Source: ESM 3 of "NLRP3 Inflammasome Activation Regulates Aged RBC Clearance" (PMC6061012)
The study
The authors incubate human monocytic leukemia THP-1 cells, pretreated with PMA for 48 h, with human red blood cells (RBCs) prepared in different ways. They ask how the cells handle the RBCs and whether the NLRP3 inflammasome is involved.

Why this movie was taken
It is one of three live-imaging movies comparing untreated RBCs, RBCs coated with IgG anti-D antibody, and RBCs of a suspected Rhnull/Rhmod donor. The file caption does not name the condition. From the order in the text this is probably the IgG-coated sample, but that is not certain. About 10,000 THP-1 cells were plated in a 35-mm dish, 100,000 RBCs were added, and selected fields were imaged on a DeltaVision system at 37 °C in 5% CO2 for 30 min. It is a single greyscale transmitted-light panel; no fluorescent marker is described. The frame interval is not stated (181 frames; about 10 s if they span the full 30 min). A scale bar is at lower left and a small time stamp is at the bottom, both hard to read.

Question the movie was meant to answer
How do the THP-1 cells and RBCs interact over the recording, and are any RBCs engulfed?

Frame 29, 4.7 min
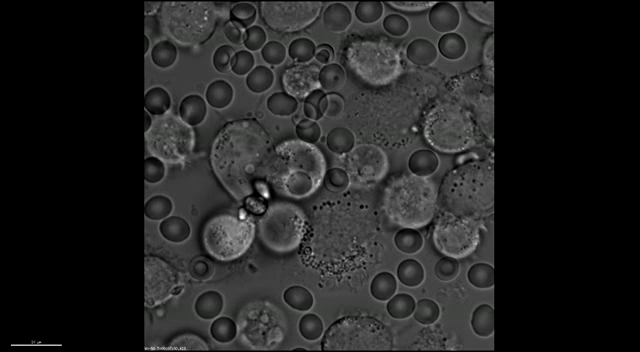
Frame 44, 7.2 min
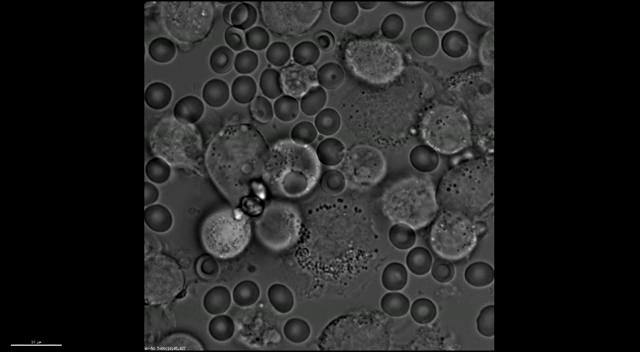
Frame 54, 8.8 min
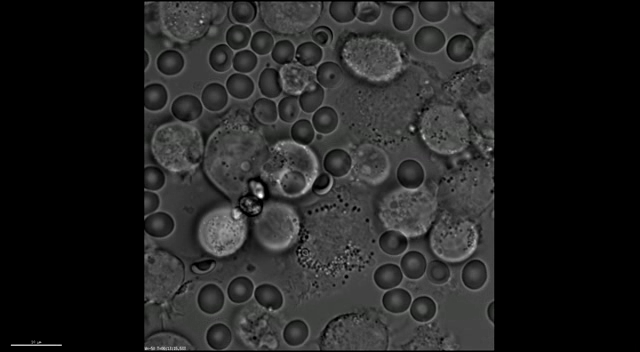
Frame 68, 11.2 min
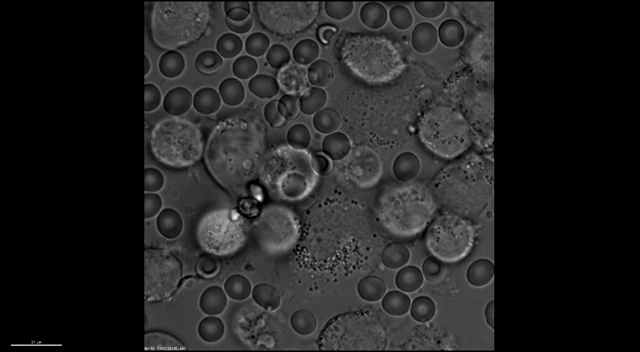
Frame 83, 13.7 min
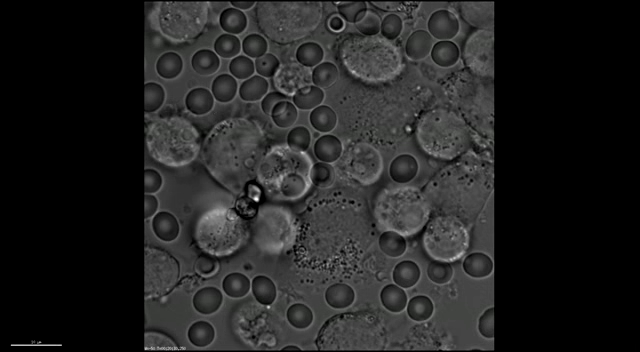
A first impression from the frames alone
The pear-shaped cell ruffles in two separate bouts, each after an RBC arrives at the same pole: possible aborted phagocytic sampling. Seen: the cell's upper edge is smooth until an RBC arrives edge-on near 6.0 min and lies beside the apex by 6.8 min. A ragged front with small vesicles then opens at about 7.2-11 min. The edge is smooth and sharply outlined again at about 15-20 min. From about 20.5 min an RBC lies tilted on the same shoulder, and a second ragged front develops at about 22-24 min and lasts for several minutes. No RBC enters. Inference: RBC contact may trigger an actin response that misses or fails to close, a recognition step that an uptake count would not register. Spontaneous ruffling with chance RBC contact is the main alternative, and two bouts in one cell are weak statistics.

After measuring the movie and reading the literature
One ruffling bout starts before red-cell arrival
One macrophage-like cell ruffles its edge in two bouts, but the first starts on the far shoulder about a minute before the red cell arrives, while the second coincides with a red cell touching, so "each bout follows contact" fails in 1 of 2 bouts and ordinary self-driven ruffling is the likelier, though untested, cause.

What could not be tested comes first: there is no RBC-free well, Fc block or actin marker, and one cell with two bouts cannot support a shuffled-contact test. The cause of the ruffling is therefore inferred.

The pear-shaped THP-1 cell does ruffle twice, with a smooth interval between. The burned-in clock cycles every four frames and ends near 45:27, so frames are about 15 s apart and the film lasts about 45 min. Splicing, drift and global focus do not explain the bouts.

Bout 1 contradicts the proposed trigger. A veil lifts off the upper-left shoulder at frames 31-34; the red cell first appears at frame 35 and settles on the right shoulder at frames 37-40. The ragged front then spreads rightward at roughly 2.5 um/min (hand-read points). By eye the response precedes the arrival by about a minute; the automatic left-sector score, contaminated by neighbours, crosses threshold only at frame 39.

Bout 2 does not settle the matter. A red cell touches the shoulder briefly at about frames 102-104 without response, draws off a few pixels, and drops into firm contact at frames 118-119, in the frames where apical haze and a spike appear. A contribution from contact is possible here. The neighbour's moving sheets also lie over the left apex just before.

Across 5 onsets in 4 cells, including one in the untreated-RBC movie, 0 of 5 visibly start at a margin touched by a red cell, but only 2 of 5 start with no red cell touching that cell at all. The left neighbour and lower-right cell are thus not clean controls, and the latter also points spikes toward a red cell. A spiky cell is ragged before red cells reach it and smoother afterwards; a small cell surrounded by red cells shows only local folds. The crowded cell in ESM 4 shows no comparable front.

I read this as probable spontaneous ruffling with chance crowding. Constitutive ruffling of unstimulated macrophages is established (PMC4823870), spontaneous microglial ruffles too (PMC6705860). The source paper already reports two cells pursuing IgG-coated red cells that escape; whether this is one of them is not stated. IgG-red-cell cups form in 2-3 min in mouse macrophages (PMC7948798); I see no cup here.

Dark granules gather at the pole before both bouts, but also at other times, and leave while the edge is still ragged. It is a weak lead only.

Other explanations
1. RBC contact triggers both bouts (first reader). Against: bout 1 order and side. About 0.05. Contact contributes to bout 2 alone: same-frame timing for it; onset about 30 px from the contact and no response to the brief f102-104 touch against it. About 0.25.
2. The ruffling left-hand THP-1 neighbour triggers the bouts. For: its pseudopod nearly reaches the pear cell at f28-29 and its sheets lie over the left apex at f104-117. Against: the pseudopod is about 30 px below the onset site; the sheets are there about 14 frames without response; two events. About 0.1.
3. Standing RBC tethered near the left shoulder triggers bout 1. Present from f1 with no effect for 30 frames. About 0.05.
4. Focus or height change imitates a ragged edge. Global sharpness is flat and discrete veils move. Under 0.05 as the whole cause.

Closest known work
Nearest: PMC4823870 (opened in passages): unstimulated macrophages and dendritic cells ruffle constitutively; spontaneous ruffling in human macrophages is stopped by a CaSR antagonist. Same: particle-independent ruffling. Differs: primary cells, no RBCs. Left as new: only one cell's timing beside RBCs.
PMC6705860 (opened): microglial ruffles arise spontaneously and, per its introduction, can travel round the periphery; its dorsal waves move 2.5 um/min, but inward, so only the order of speed matches.
PMC7948798 (opened): live 3D imaging of mouse macrophages taking human RBCs; IgG-RBC cups form in 2-3 min; protrusions in NOTAM cells are prone to retraction. Nearest precedent for the aborted-uptake reading.
PMC4310286 (opened): M-CSF and PMA induce macropinocytosis; irregular marginal ruffles are described for M-CSF.
PMC5481797 (not opened, abstract): circular dorsal ruffles are propagating actin fronts.

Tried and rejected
First crops were on the wrong (vacuolated) cell. Automatic RBC segmentation merged objects and failed, so contacts are by eye. Texture score is clean only at the apex: in the left sector it crosses threshold only at f39-41 for bout 1, later than my by-eye onset, and again at f110-115 from the neighbour's sheets; in the RBC-side sector it follows the RBC. Outline loss at -105/-95 deg (f21-23) is unreliable. I earlier described f103-117 as continuous near-contact; the close-up shows touch only at about f102-104, now corrected. I also dropped the left neighbour and lower-right cell as RBC-free controls, because RBCs touch them elsewhere. A shuffled-contact test is not meaningful with two bouts.

